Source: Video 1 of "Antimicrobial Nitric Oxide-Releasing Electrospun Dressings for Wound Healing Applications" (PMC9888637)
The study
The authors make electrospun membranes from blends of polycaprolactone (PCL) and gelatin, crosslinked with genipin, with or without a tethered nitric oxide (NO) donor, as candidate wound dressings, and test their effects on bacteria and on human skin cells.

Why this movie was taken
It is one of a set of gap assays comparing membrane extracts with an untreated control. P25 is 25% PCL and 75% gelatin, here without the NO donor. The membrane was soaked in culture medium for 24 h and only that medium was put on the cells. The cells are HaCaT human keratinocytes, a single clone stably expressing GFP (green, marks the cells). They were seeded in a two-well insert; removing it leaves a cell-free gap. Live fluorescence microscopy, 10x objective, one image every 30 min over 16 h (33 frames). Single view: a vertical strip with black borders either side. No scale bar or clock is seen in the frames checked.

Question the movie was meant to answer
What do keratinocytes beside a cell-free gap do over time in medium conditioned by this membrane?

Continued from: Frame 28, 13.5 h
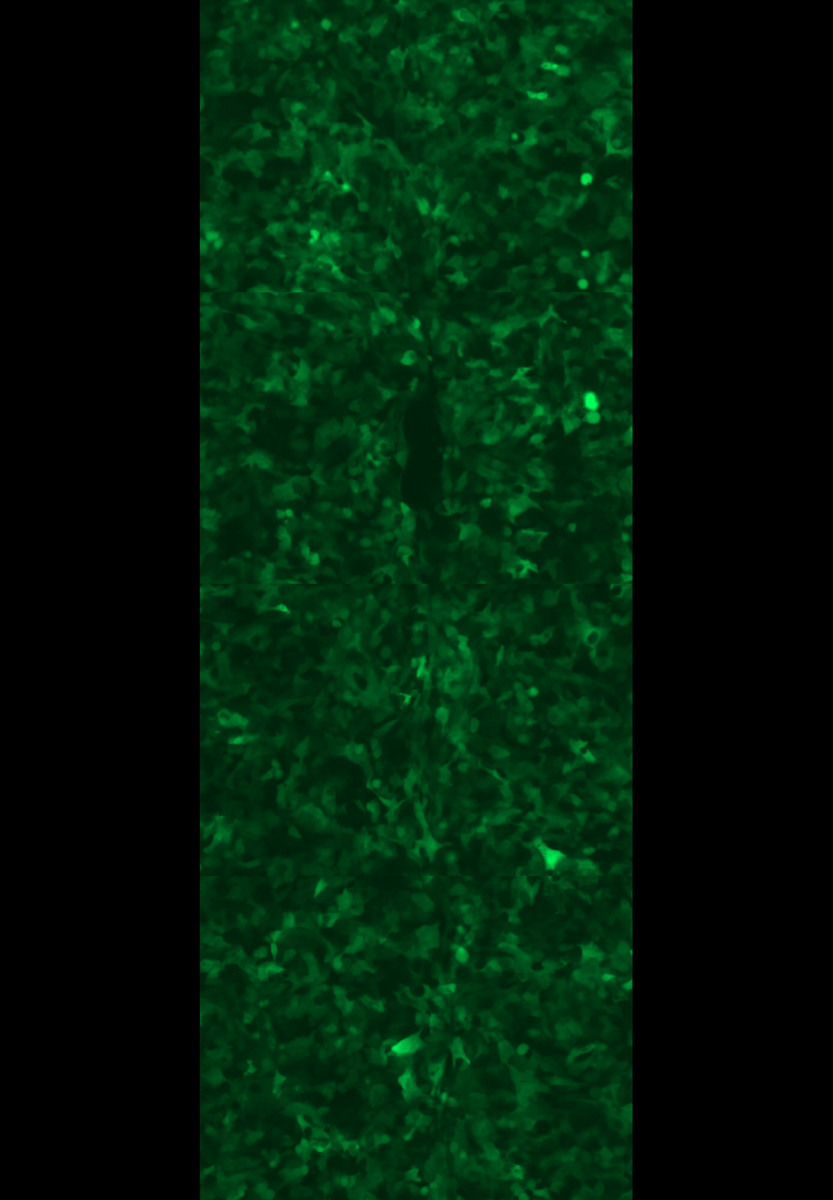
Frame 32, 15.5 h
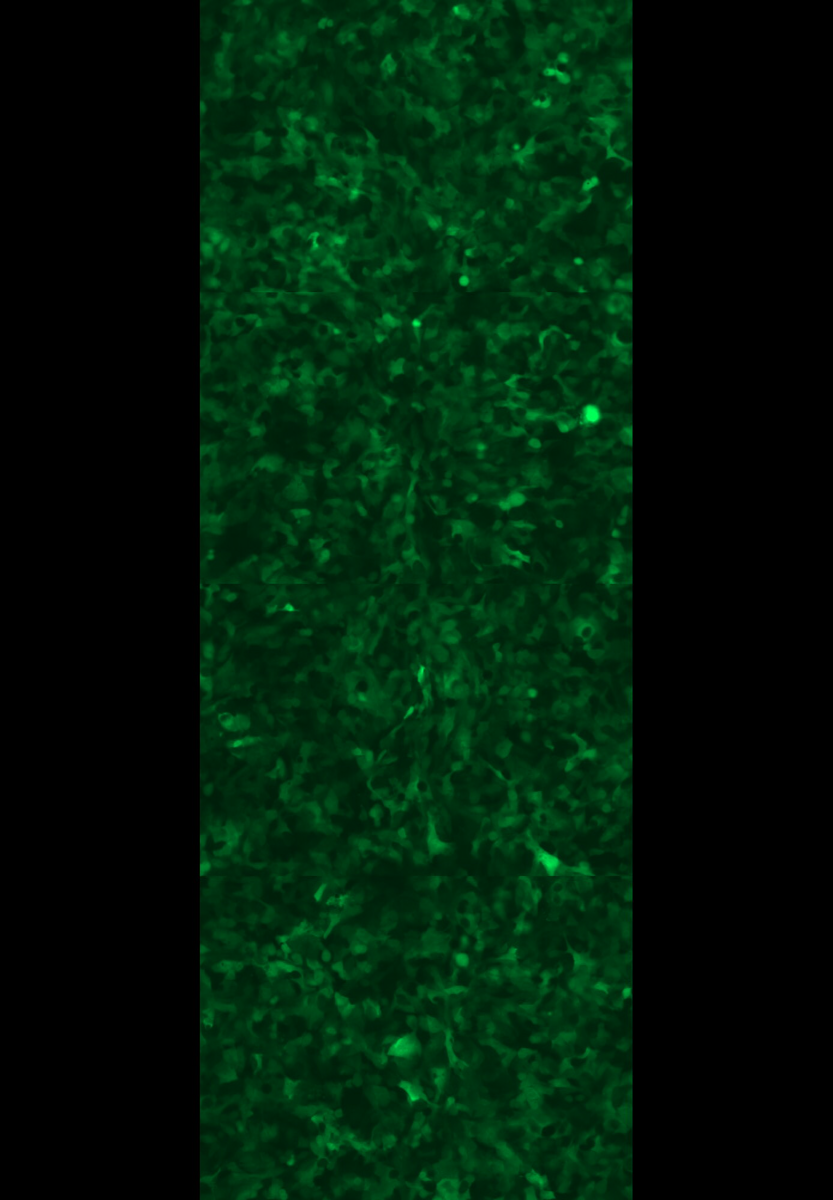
The two keratinocyte sheets complete the visible closure: the last pocket narrows to a slit by 14.5 h, to a trace by 15 h, and is no longer distinct at 15.5 h. Dim cells cover the join, some elongated along it, probably held by new cadherin junctions. The thin dark seam below the middle also fades, so residual slits or very thin cells there have probably been filled or thickened. Medium conditioned by this membrane therefore permits full closure within about 15.5 h; whether it speeds closure needs the control.

Cells keep dividing and remodelling after contact. The bright sphere behind the upper right seam becomes two bodies at 14 h, which stay paired, after about two hours of rounding: another probable division. Near the upper seam, one cell rounds abruptly into a bright sphere at 15 h, possibly entering mitosis or being squeezed out, while a second condenses into a bright body with thin processes. In the lower left sheet, the elongated bright cell shortens into a rounder dome.

The small round body beneath the very large cell turns bright and granular at 15 h and is gone at 15.5 h, while the large cell stays whole. A neighbour that died or was engulfed fits better than a daughter cell.

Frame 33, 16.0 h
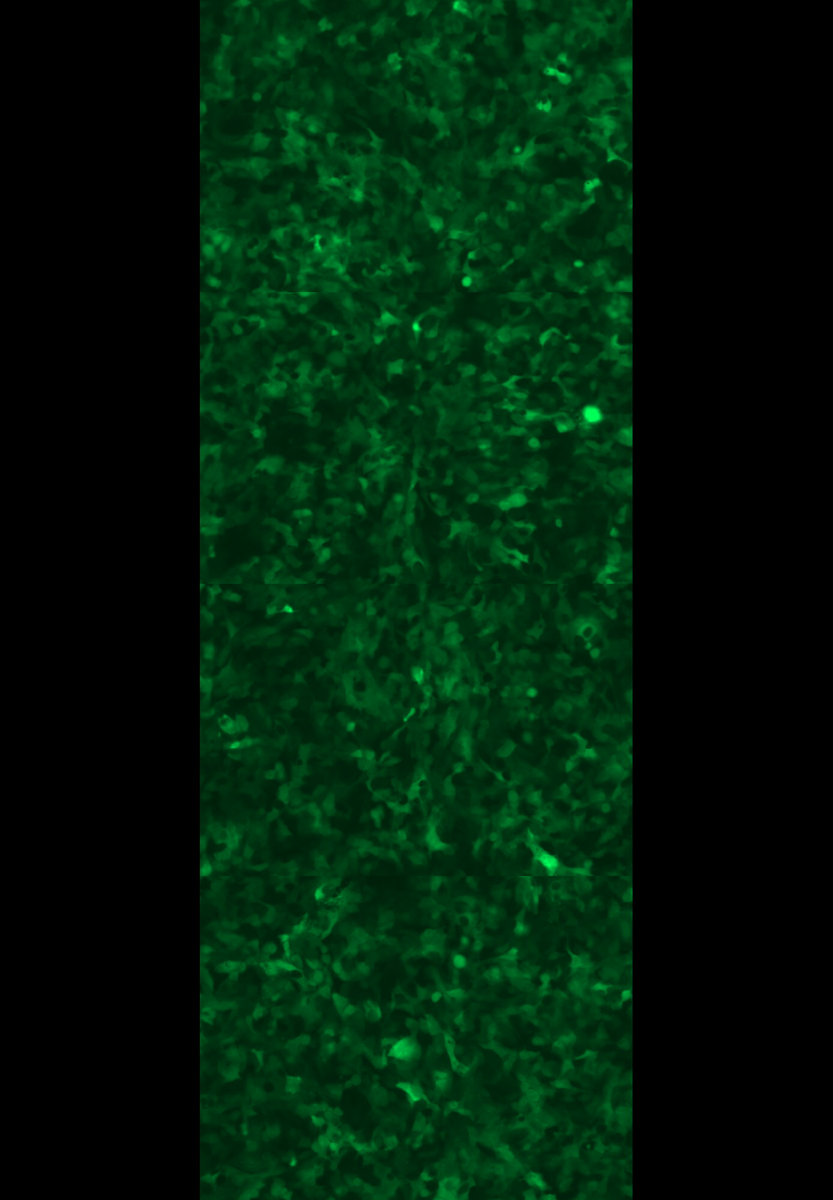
The two keratinocyte sheets hold together as one continuous layer: no gap reopens along the former join in the last half hour, so the closure seen at 15.5 h is stable over this short time. Cells shift only slightly and still change shape along the seam, as expected when space is filled and neighbours limit each other's protrusions.

The two bright cells near the upper seam behave differently. One stays a smooth sphere, rounded for only about an hour; the dividing cells elsewhere took up to two hours to split, so mitosis remains as possible as extrusion. The other keeps thin processes on either side of its bright body and is probably still anchored and stretched between neighbours.

The very large round body stays undivided. The paired bodies from the two divisions behind the upper right seam remain in the layer, so the sheet is still adding cells after closing. The extract thus allows collective migration and closure; any benefit needs the untreated control.

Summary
Two sheets of GFP-expressing HaCaT keratinocytes closed a cell-free gap by moving as connected layers. Insert removal had left free space rather than torn cells. In other epithelia, such space lets edge cells polarise, extend lamellipodia and pull on followers through cadherin junctions; the molecules are not labelled here.

After about half an hour with little movement, both sheets advanced about equally. The gap was about a quarter narrower at 4 h, 40% at 6 h and nearly 60% at 8 h. From 2 h the pace was sustained, with cells many rows back travelling too, so followers probably crawled actively. Local leaders pushed ahead, stalled and were caught up, and one follower became a leader.

By 10 h the gap was more than three-quarters closed and uneven. Leaders bridged it by about 10.5 h, splitting it into pockets that narrowed from their sides and ends. One pocket, under 2% of the original gap, remained at 13.5 h, and none was distinct at 15.5 h. The layer stayed continuous at 16 h. At least three cells in the right sheet rounded up and split into pairs (by 8, 11.5 and 14 h), so division continued during closure.

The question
In medium conditioned by this membrane, keratinocytes beside the gap migrate collectively from both sides, meet and form a visibly continuous layer within about 15.5 h. The movie answers this descriptive question clearly: 0 and 4 h show early advance, 10 h first contact, 13.5 h the last pocket, and 15.5–16 h closure. Scattered cell loss did not stop it and some cells divided, so the extract is not grossly toxic over this period.

Whether the extract speeds or slows closure is not answered, because that needs the untreated control and replicates. Divisions were not counted systematically, so their share is unknown, although movement accounts for the visible advance of the margins. Very dim cells make exact closure times uncertain, and new junctions are inferred.

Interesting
1. Leaders are local and temporary. The upper right group advanced, stalled at about 6 h and then bridged first, while a follower lower down joined the front and led. In another epithelium, followers pull on future leaders and so select them (PMC6110746), so local tension may matter more here than fixed cell identity. Confidence is moderate; an ERK reporter, traction measurements and laser removal of leaders would test it.

2. Bridging divides the gap into lens-shaped pockets (10–13.5 h) that seal from their ends as well as their sides. The last to close was not wider at the start; both margins simply moved least there. Other gap assays from this study also closed through pockets, so the pattern is not peculiar to this extract. Elsewhere, convex epithelial edges favour crawling and concave edges purse-string closure (PMC12527913). The pattern is clear but the mechanism is not; imaging actin and E-cadherin, with Rac or myosin inhibition, could separate them.

3. A very large migrating cell rounded by 8.5 h and stayed round to 16 h, whereas cells seen dividing were spherical for two hours or less. A dimmer neighbour beneath it rounded at 13.5 h, turned granular and was gone by 15.5 h, having died or perhaps been engulfed. The large cell could be polyploid and arrested in mitosis, or detaching or dying. Confidence is high for the rounding, low for the cause; a histone reporter and a caspase or membrane-integrity dye would distinguish these, with controls showing whether the extract matters.

